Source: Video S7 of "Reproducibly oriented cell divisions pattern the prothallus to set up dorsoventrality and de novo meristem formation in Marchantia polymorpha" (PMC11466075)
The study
The authors grow Marchantia from single-celled spores and use live confocal imaging, 3D reconstruction, gene expression and mutants to follow, at cellular resolution, how the haploid plant body is built.

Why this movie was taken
It follows a later stage of the living sporeling, when it bears an already expanded flabellum (the authors' name for a flat part of the young plant). The plant carries proMpROP:mScarlet-NLS, which marks nuclei, and proMpUBE2:mScarlet-AtLTI6, which marks plasma membranes and so cell outlines. Both use the same red fluorophore and appear together in one greyscale panel. No mutation or drug treatment; this marker line serves as wild type. The sporeling was filmed between days 10 and 13, under white light between z-stacks. Imaging is stated as 59 h at 1 h per frame, with a 5 h gap at time point t38, so a jump is possible there. No clock is printed. Scale bar 20 µm.

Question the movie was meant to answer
Where do cells divide and enlarge in the sporeling at this stage, and how does its outline change, if at all?

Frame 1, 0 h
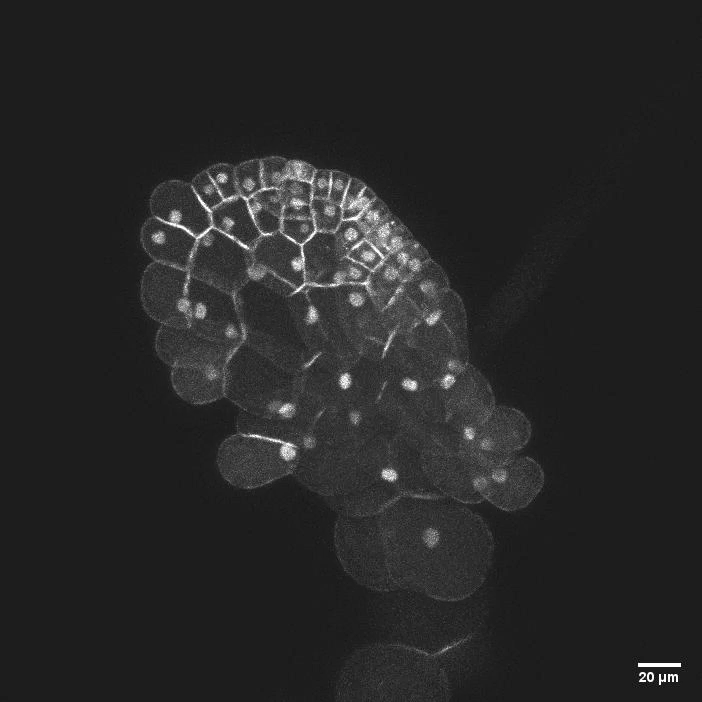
This Marchantia sporeling is a young haploid plant built from a single spore. Large, rounded cells at its base probably belong to the earlier, loosely organised growth, and they carry the flabellum, a flattened plate of cells. In liverworts such plates grow mainly from a marginal meristem: apical cells cut off daughters, which divide a few more times, then stop and enlarge as their vacuoles fill and their walls yield to turgor. Nuclear and plasma-membrane markers together let us follow new partitions, cell lineages and expansion, and so ask whether division stays focused on one margin and how unequal growth reshapes the plate.

At day 10 the flabellum is already strongly graded. Small cells with closely spaced nuclei line the distal rim and are most crowded along one shoulder, which is the likeliest meristematic region. Pairs of narrow rim cells share straight walls perpendicular to the edge, suggesting recent divisions that widen the margin. Toward the base and along the opposite flank, cells are several times larger, with dark interiors and many nuclei lying against walls, as expected of vacuolated, expanding cells. The dividing rim is still convex, with no notch. A single frame cannot identify the apical cell or show rates.

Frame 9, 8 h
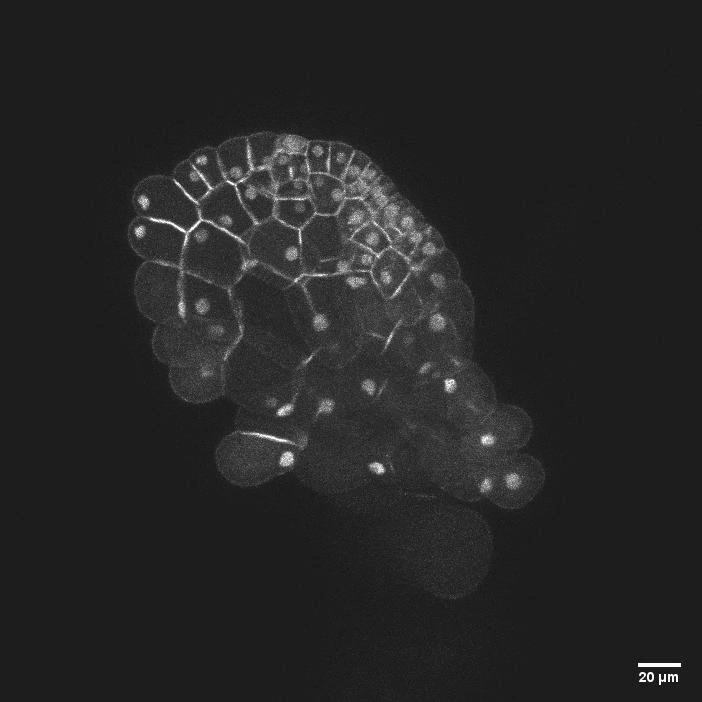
The flabellum is extending at its distal end: cells enlarge behind the rim while small cells continue to partition. The top of the rim moves outward by about 12 µm, yet junctions and rounded cells toward the base barely shift. The movement grows from base to rim, as expected if extension is concentrated in the distal half. The large basal cells fade mainly because they leave the focal plane, so tilt may contribute.

Just beneath the rim, one cell divides between 4 and 5 h, when a short new partition perpendicular to the margin separates two nuclei. Division is therefore not confined to the outermost row. The broader vacuolated cells behind lengthen without clear new walls, probably through turgor-driven wall yielding. In two flank marginal cells, nuclei move toward the outer wall without dividing, perhaps displaced by vacuole enlargement or cytoskeletal movement.

The crowded shoulder remains rich in small cells, but overlap hides individual divisions. The rim is still convex, without a notch.

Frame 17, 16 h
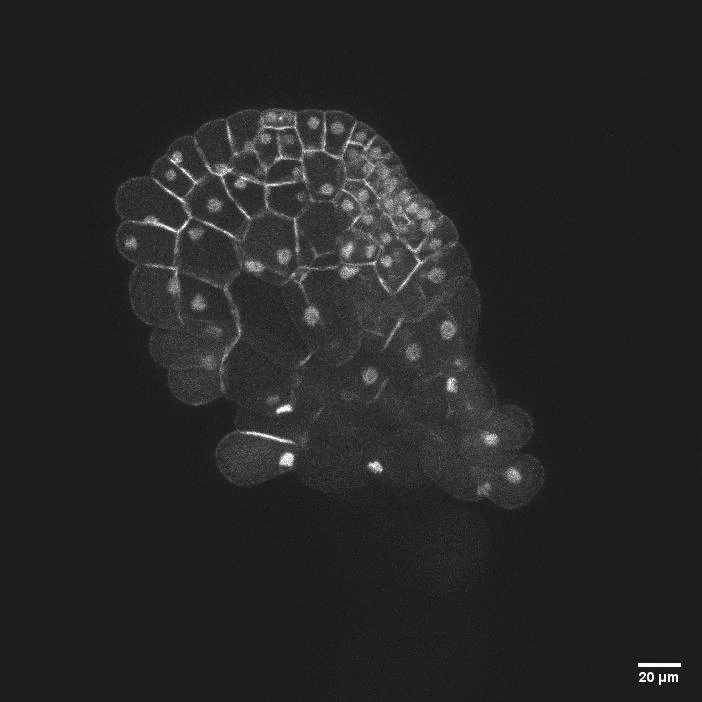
The flabellum keeps extending at its distal end: the rim advances another 10–11 µm or so, the opposite flank bulges outward less, and the basal cells hardly shift. This repeated base-to-rim gradient favours real distal growth over tilt. The two daughters of the earlier subapical division enlarge, and the wall between them lengthens; cells behind them also elongate without clear new walls, consistent with turgor-driven expansion after division.

The crowded shoulder now shows that it is dividing. Two neighbouring cells just inside its margin each hold one bright nucleus at 9 h and two dimmer, touching nuclei at 10 h, which separate over the next hours; in the upper cell a wall lies between them by 11 h. Dim new nuclei fit NLS-mScarlet re-entering after mitosis. Division thus reaches inward from the margin, although overlap still hides much of the outermost row.

The shoulder's small cells persist while neighbours on both sides swell outward, so its nearly straight edge becomes very shallowly concave, by about 3 µm. If this persists, it could be an incipient notch, probably formed because small, dividing cells expand less than their flanks.

In the upper of the two flank cells, the nucleus moves from the outer wall to the shared wall without division, so its earlier outward position was not a lasting commitment.

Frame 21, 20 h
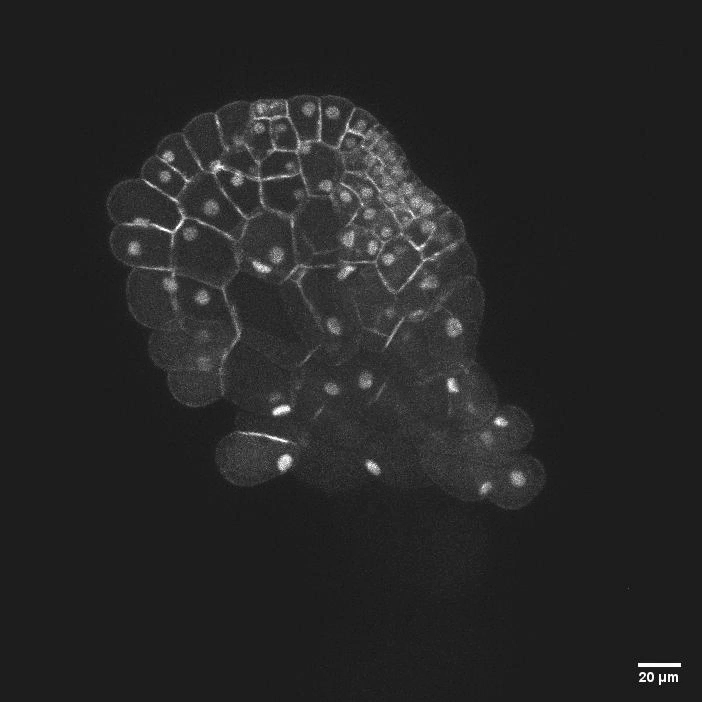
The flabellum keeps building its distal half at a steady pace. The rim moves out about 7 µm in 4 h, or 1.7–1.8 µm per hour, a little faster than before, and the opposite flank bulges by about 4 µm while the basal cells hold still.

At the top of the margin, a small brick-shaped cell stands apart from its neighbours. Its interior is bright and textured, and it holds one round nucleus plus a smaller bright spot beside it; no partition forms between them over these 4 h. It is therefore not visibly dividing, and its unusual contents suggest a specialised cell. The wall beneath it belongs to the boundary with the two subapical daughters.

The shoulder's concavity deepens slightly as cells on both sides advance further than its small, crowded cells. This strengthens the incipient-notch reading and fits differential expansion better than cell loss, since no gap or collapsed cell appears.

Toward the base, nuclei of large vacuolated cells shift by several micrometres without clear new walls, so they are probably repositioning rather than dividing.

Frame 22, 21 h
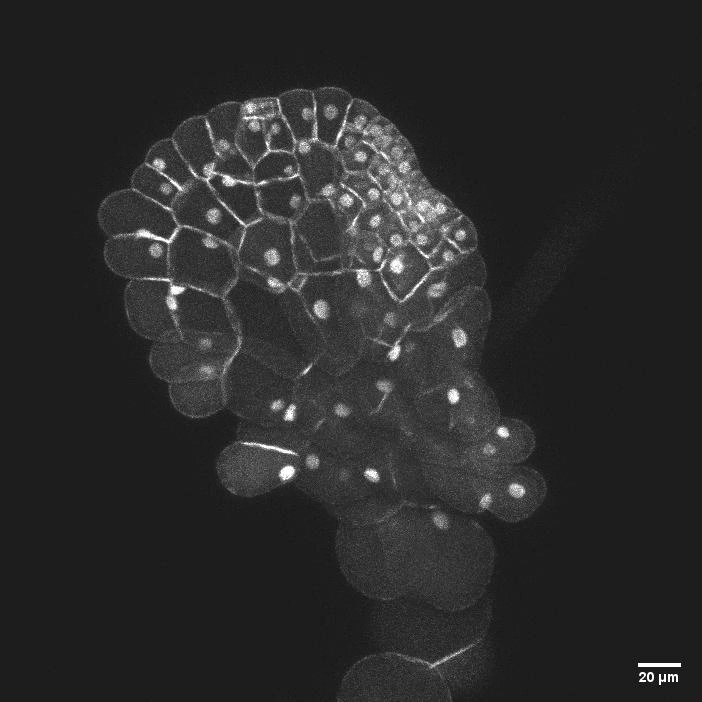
The flabellum is still extending through its distal half, and its growth leaves the crowded shoulder further behind. The top rim gains about 8–9 µm on the basal cells in this one step, and the opposite flank about 4–5 µm. At the rate of the previous hours such growth takes about 5 h, so this "hour" probably spans the stated 5 h recording gap rather than a growth burst. The large rounded basal cells and a faint tube, probably a rhizoid, become visible again because the imaging volume changed; they are not new.

At the shoulder, the small-celled margin now sits in a clear concavity between two bulging flanks. This strengthens the notch reading: meristematic cells stay small while their displaced descendants probably enlarge on either side. On the basal flank, a straight wall now separates two nuclei in small cells, suggesting a recent division, though refocusing could have revealed it.

In the vacuolated cells, nuclei have moved, some against shared walls, without clear new partitions, so enlargement still dominates there.

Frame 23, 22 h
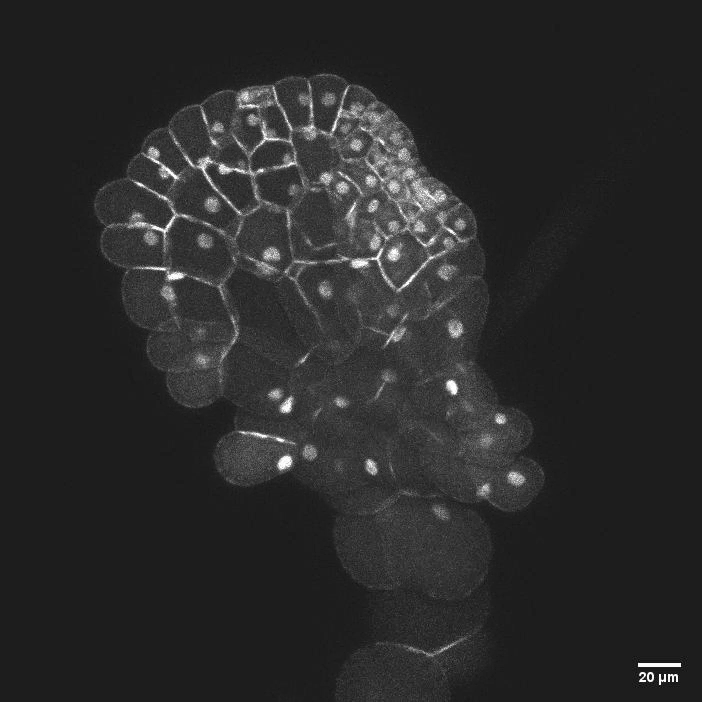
Over this hour the flabellum grows only slightly. Nearly the whole sporeling shifts distally by 5–6 µm, basal cells included, so this is displacement of the plant; the rim gains only about 1–1.5 µm on the base. That fits the earlier slow extension and supports a recording break, not a growth burst, before 21 h.

The shoulder keeps its concavity and small, crowded cells. One patch beside the notch now has a diffuse nuclear-marker signal, perhaps NLS-mScarlet released at mitosis, but overlapping cells could produce the same look.

In several vacuolated cells, nuclei move about 4–5 µm relative to their walls: one leaves its distal wall toward the cell centre and another approaches its basal wall. No new partitions appear, so these are probably cytoskeletal movements or shifts of cytoplasm around the vacuole.

The brick-shaped marginal cell still shows one clear nucleus and a bright, textured interior, without a partition. It may have unusually dense or specialised contents.

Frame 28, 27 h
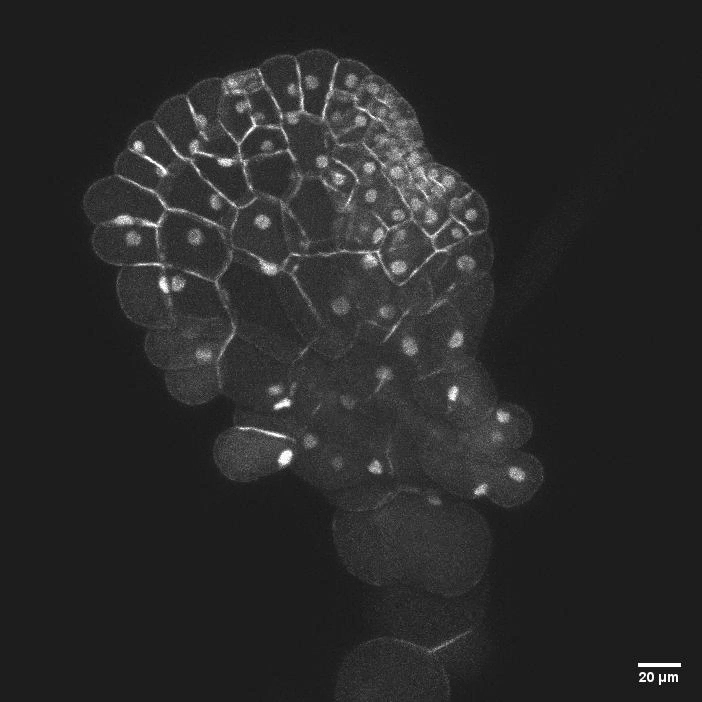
The flabellum keeps extending distally while its small-celled shoulder lags, so the shallow concavity becomes a sharper notch. The top rim gains about 9 µm on the basal cells in 5 h, steadily and without a jump, and both the opposite flank and the small lobe beyond the notch push outward by about 5–6 µm. Cells behind the rim widen without clear new walls, so turgor-driven expansion probably supplies most of this growth. In older Marchantia thalli, too, modelling requires local growth suppression at the apex to maintain the notch (PMC5226888).

Within the notch, cells remain small, with closely spaced nuclei and short walls. The diffuse nuclear-marker patch seen beside it at 22 h now gives way to discrete nuclei, consistent with completed mitosis, although overlap prevents me from pairing daughters.

In one mid-plate vacuolated cell, the nucleus leaves the basal wall for the cell centre by 24 h and stays there undivided, so repositioning need not lead promptly to division. The brick-shaped marginal cell also remains undivided; it could be an oil-body cell, whose internal membrane shares properties with the plasma membrane (PMC7708844) and so might carry the membrane marker.

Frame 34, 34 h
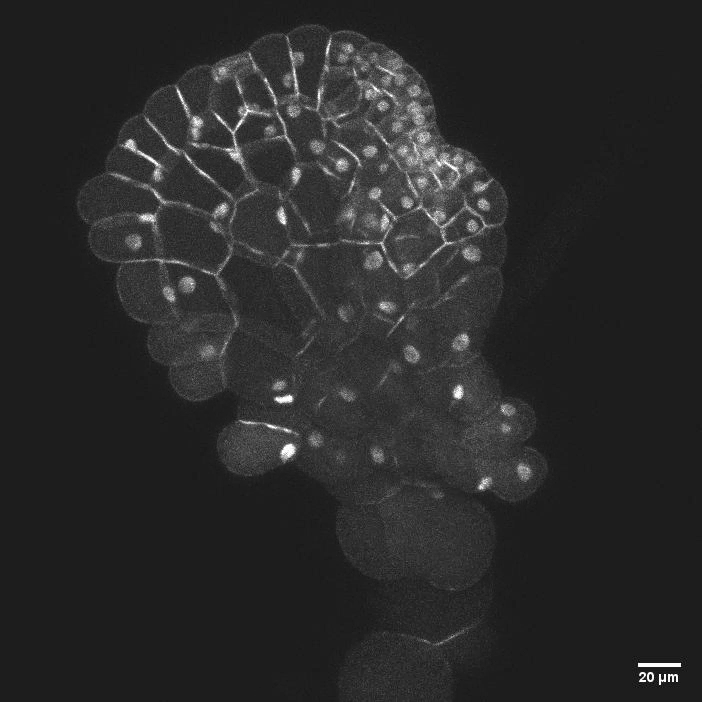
The flabellum is combining division at the notch and nearby rim with broader expansion. The top rim gains about 9 µm on the basal cells over 7 h, gradually and slightly more slowly than in the previous interval. The lobe beyond the notch pushes out by about 7–8 µm, the opposite flank by about 4 µm. The notch margin also advances, so the indentation reflects slower relative growth, not arrested growth.

On the lobe, a marginal cell divides: its single nucleus is distinct at 32 h, gives way to diffuse signal at 33 h, and is replaced by two nuclei side by side at 34 h. That is the sequence expected when NLS-mScarlet escapes at mitosis and re-enters daughter nuclei, and this marker line shows it plainly in younger, uncrowded sporelings. On the other side of the notch, a larger rim cell probably divides too: it holds one nucleus until 30 h and two dimmer ones from 31 h, though no wall between them is visible in this view.

The vacuolated cells enlarge without clear division. One nucleus appears to travel about 25 µm along a shared wall between 31 and 33 h; another, long central, reaches a side wall by 34 h. Such rapid movements are probably cytoskeletal. The possible oil-body cell remains undivided.

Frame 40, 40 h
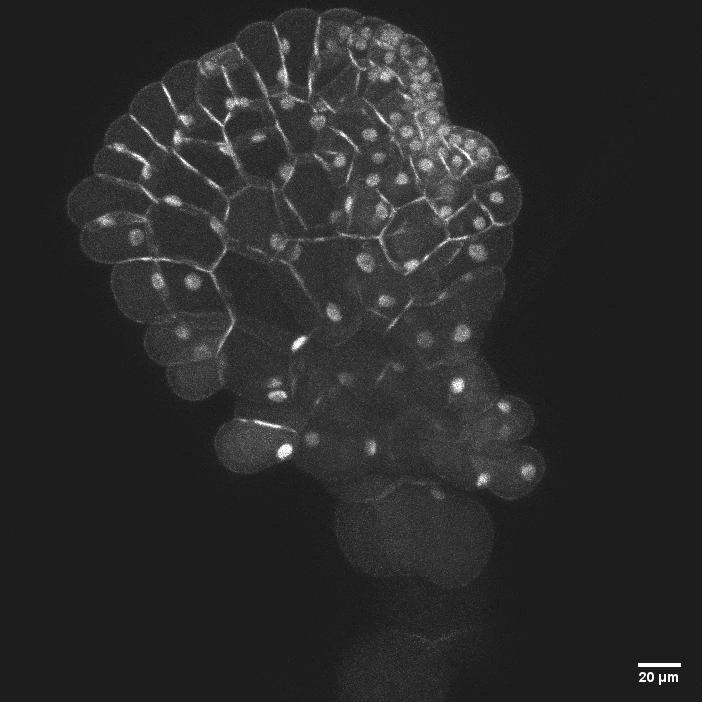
The flabellum keeps growing around its small-celled notch, and the lobe beyond it now contributes as much as the tip. The top rim and this lobe each gain about 6–7 µm on the basal cells over 6 h; the opposite flank gains about 3–4 µm. The notch floor moves distally with the plate but outward less than the lobe, so the cleft sharpens, which fits dividing cells staying small while their probable descendants enlarge on both sides.

Nuclei remain crowded among short walls at the notch, consistent with continued division, but overlap hides any complete mitosis. Vacuolated cells add no clear walls: one mid-plate nucleus leaves its side wall for the centre by 35 h, then settles against the basal wall by 37 h, again repositioning without dividing. The possible oil-body cell also stays undivided.

Growth shows no jump near 38 h, supporting the recording break before 21 h rather than here.

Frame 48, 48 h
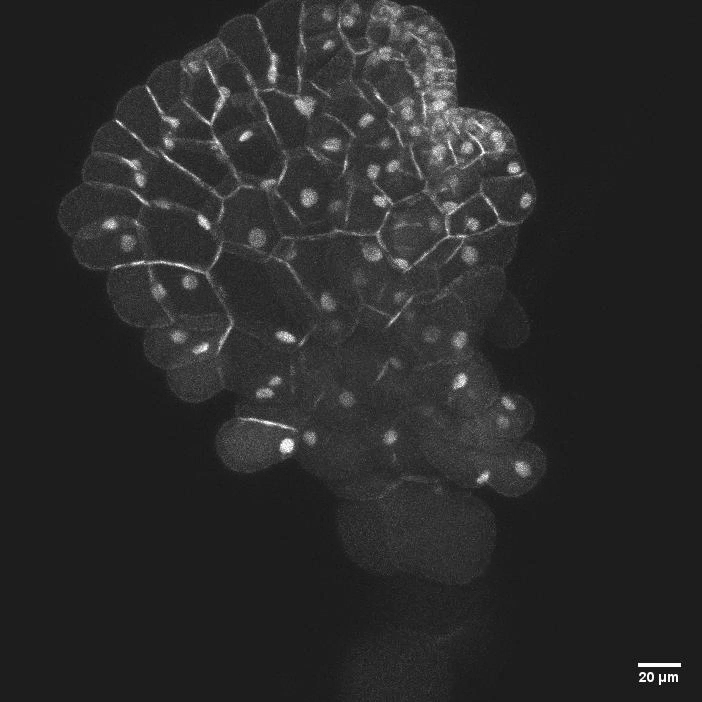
The flabellum widens around its notch, still by dividing small cells there and expanding cells beside it. Over 8 h the lobe beyond the notch pushes sideways by about 7 µm and distally by about 10 µm, and the opposite flank bulges about 4 µm, while the basal cells and lower mid-plate junctions hold still. The notch floor advances by roughly 9 µm too, so it is still growing, yet the cleft approaches a right angle. The top rim has left the field, so its extension cannot be measured.

In the lobe, the two daughter nuclei from the 33–34 h division disappear together at 44 h, leaving diffuse marker signal, and by 45 h about four nuclei and a bright new wall replace them. Overlap cannot explain this loss and return, so the sister cells probably divide in near synchrony, about 11 h after their own birth. On the other side of the notch, a marginal cell's nucleus turns diffuse at 47 h and a new wall perpendicular to the edge appears by 48 h, adding to a ladder of narrow cells that widens the margin.

One mid-plate nucleus leaves a side wall after 45 h and reaches the cell centre without a partition. On the lobe-side flank, a faint rounded bulge, absent at 46 h, appears at 47 h and enlarges by 48 h, probably a cell growing outward.

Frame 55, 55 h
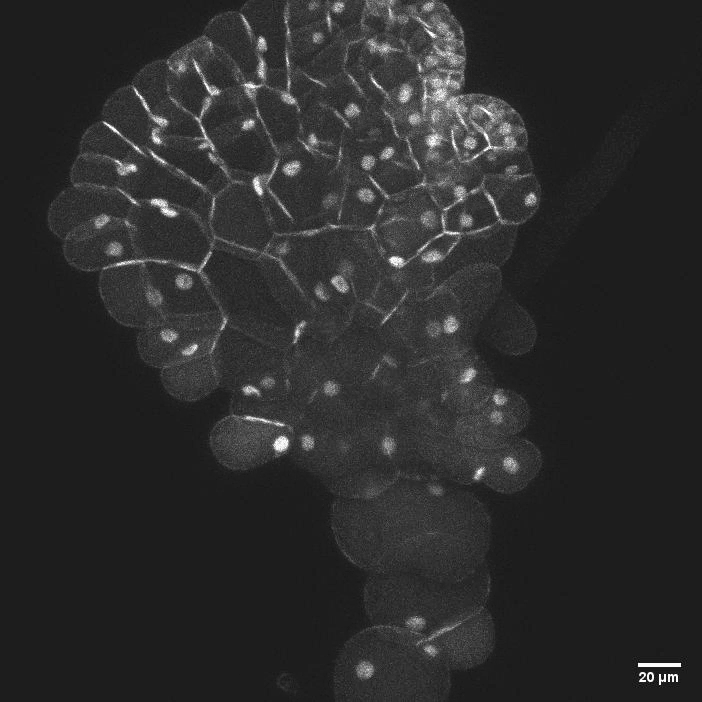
The flabellum keeps growing around its notch, with expansion now strongest on the meristematic side. Relative to the basal cells, the margin distal to the notch pushes sideways by about 7–10 µm and the lobe by about 6 µm, against 2–3 µm on the opposite flank. The notch floor also advances, staying packed with small cells and close nuclei, so the cleft persists as a growing region, though overlap hides most divisions.

In the vacuolated plate, nuclei migrate without new partitions. One crosses its cell to the far side by 50–51 h, then returns by 52 h to lie against a neighbour's nucleus at their shared wall. Another travels about 20 µm after 51 h and ends beside a nearly stationary nucleus. Both pairs resemble fresh daughters but arise by convergence, probably cytoskeletal.

The lobe-side bulge enlarges until about 50 h, before the imaging volume changes at 51 h, and then holds its size, so it is a real outgrowth that pauses. It could be a young rhizoid, but rhizoids in other sporelings of this line lengthen quickly into tubes, and this one has not. At 51 h the faint long tube seen at 0 h and from 21 h, probably a rhizoid, brightens again together with the lower basal cells, because the imaging volume changed rather than by sudden growth.

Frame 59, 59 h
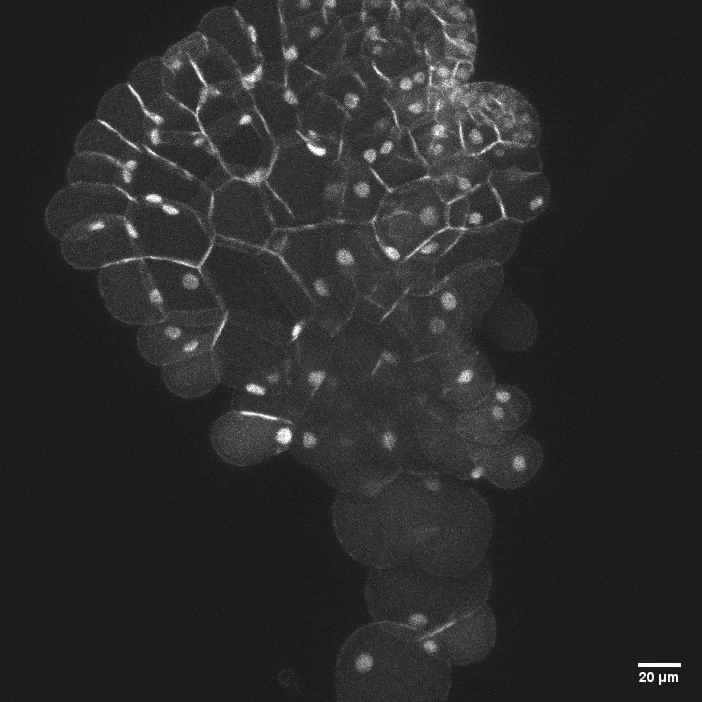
The flabellum ends the recording still growing around its notch. Over 4 h, the upper lobe and the margin distal to the notch each push sideways by about 5 µm relative to the basal cells, against 2–3 µm on the opposite flank. The notch floor moves sideways with them by about 5 µm but hardly further distally, so the cleft deepens between two swelling sides, and crowded nuclei among short walls still mark it as the likely meristem.

Just behind the notch, two neighbouring nuclei that merge into one elongated signal at 55–57 h are separate again by 58–59 h. They were already distinct at 54 h, and no diffuse mitotic phase comes between, so this is overlap of two nuclei rather than a late division.

The vacuolated plate adds no clear walls. One nucleus of the converged mid-plate pair moves about 10 µm away within the first hour, confirming that these were not fresh daughters. Another crosses to a wall and flattens there, probably pressed by the vacuole. In a flank cell, a nucleus shifts from the centre to the inner wall.

The lobe-side bulge does not enlarge measurably, so its growth has paused and it shows no sign of becoming a tube.

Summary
The sporeling builds its flabellum from one region of small cells at the margin. These cells divide repeatedly, and their displaced descendants probably enlarge as vacuoles fill and walls yield to turgor. At 0 h that region lies along a convex shoulder, with larger cells toward the base and opposite flank. A subapical cell divides between 4 and 5 h and two cells just inside the shoulder between 9 and 10 h, so division is not limited to the outermost row. By 16 h the flanks outgrow the small cells and the shoulder is slightly concave. It is a clear concavity by 21 h, a notch by 27 h and a deep cleft by 40–59 h. The notch floor also advances, so it lags rather than stops. Basal cells change little, and the vacuolated plate adds no clear walls while its nuclei move widely. About 5 h of growth appears between 20 and 21 h, where the recording break probably lies, so later labels may understate elapsed time.

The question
The movie answers outline and enlargement clearly, and division in part. The margin goes from convex (0 h), through shallow concavity (16–21 h), to a single notch (27, 40 and 59 h), with the indentation deepening from about 3 µm at 16 h to about 13 µm at 59 h. Enlargement is strongest in the distal half, behind the rim and on both sides of the notch. The flank opposite grows more slowly and the base hardly at all. Small, crowded cells mark the notch as the main division zone, supported by divisions in its lobe at 33–34 h and 44–45 h and in the ladder of narrow cells at 47–48 h; a larger rim cell on its other side probably divides at 30–31 h. Overlap hides most partitions, so no apical cell or overall division rate can be identified. The top rim leaves the field by 48 h.

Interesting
1. One marginal lobe cell appears to give two nuclei at 34 h and about four at 45 h, the sisters losing and regaining nuclear signal together. This suggests a cell cycle of about 11 h and near-synchronous sisters beside the notch. I am fairly confident of the mitoses, less of the pairing. A cell-cycle marker and three-dimensional lineage tracing would test it.

2. Nuclei in vacuolated cells travel up to about 25 µm in 2 h without division, and neighbouring nuclei can converge to mimic daughters. I am confident of the movement, not its cause. Faster imaging with actin or microtubule markers and depolymerising drugs would test for cytoskeletal transport.

3. The brick-shaped rim cell never visibly divides, while the margin between it and the notch lengthens from roughly 110 µm at 27 h to 145 µm at 40 h. It may be an oil-body cell that left the cycle early: the oil-body membrane shares properties with the plasma membrane (PMC7708844), which could explain its bright, textured interior. The identity is a guess. An oil-body marker or lipid stain would test it.

4. Rim cells on the flank away from the notch roughly double in length perpendicular to the edge, adding few walls (0, 27 and 40 h). This suggests oriented expansion that broadens the plate after division slows. I am moderately sure, because focus affects apparent length. Three-dimensional segmentation, with microtubule or cellulose imaging, would test it.

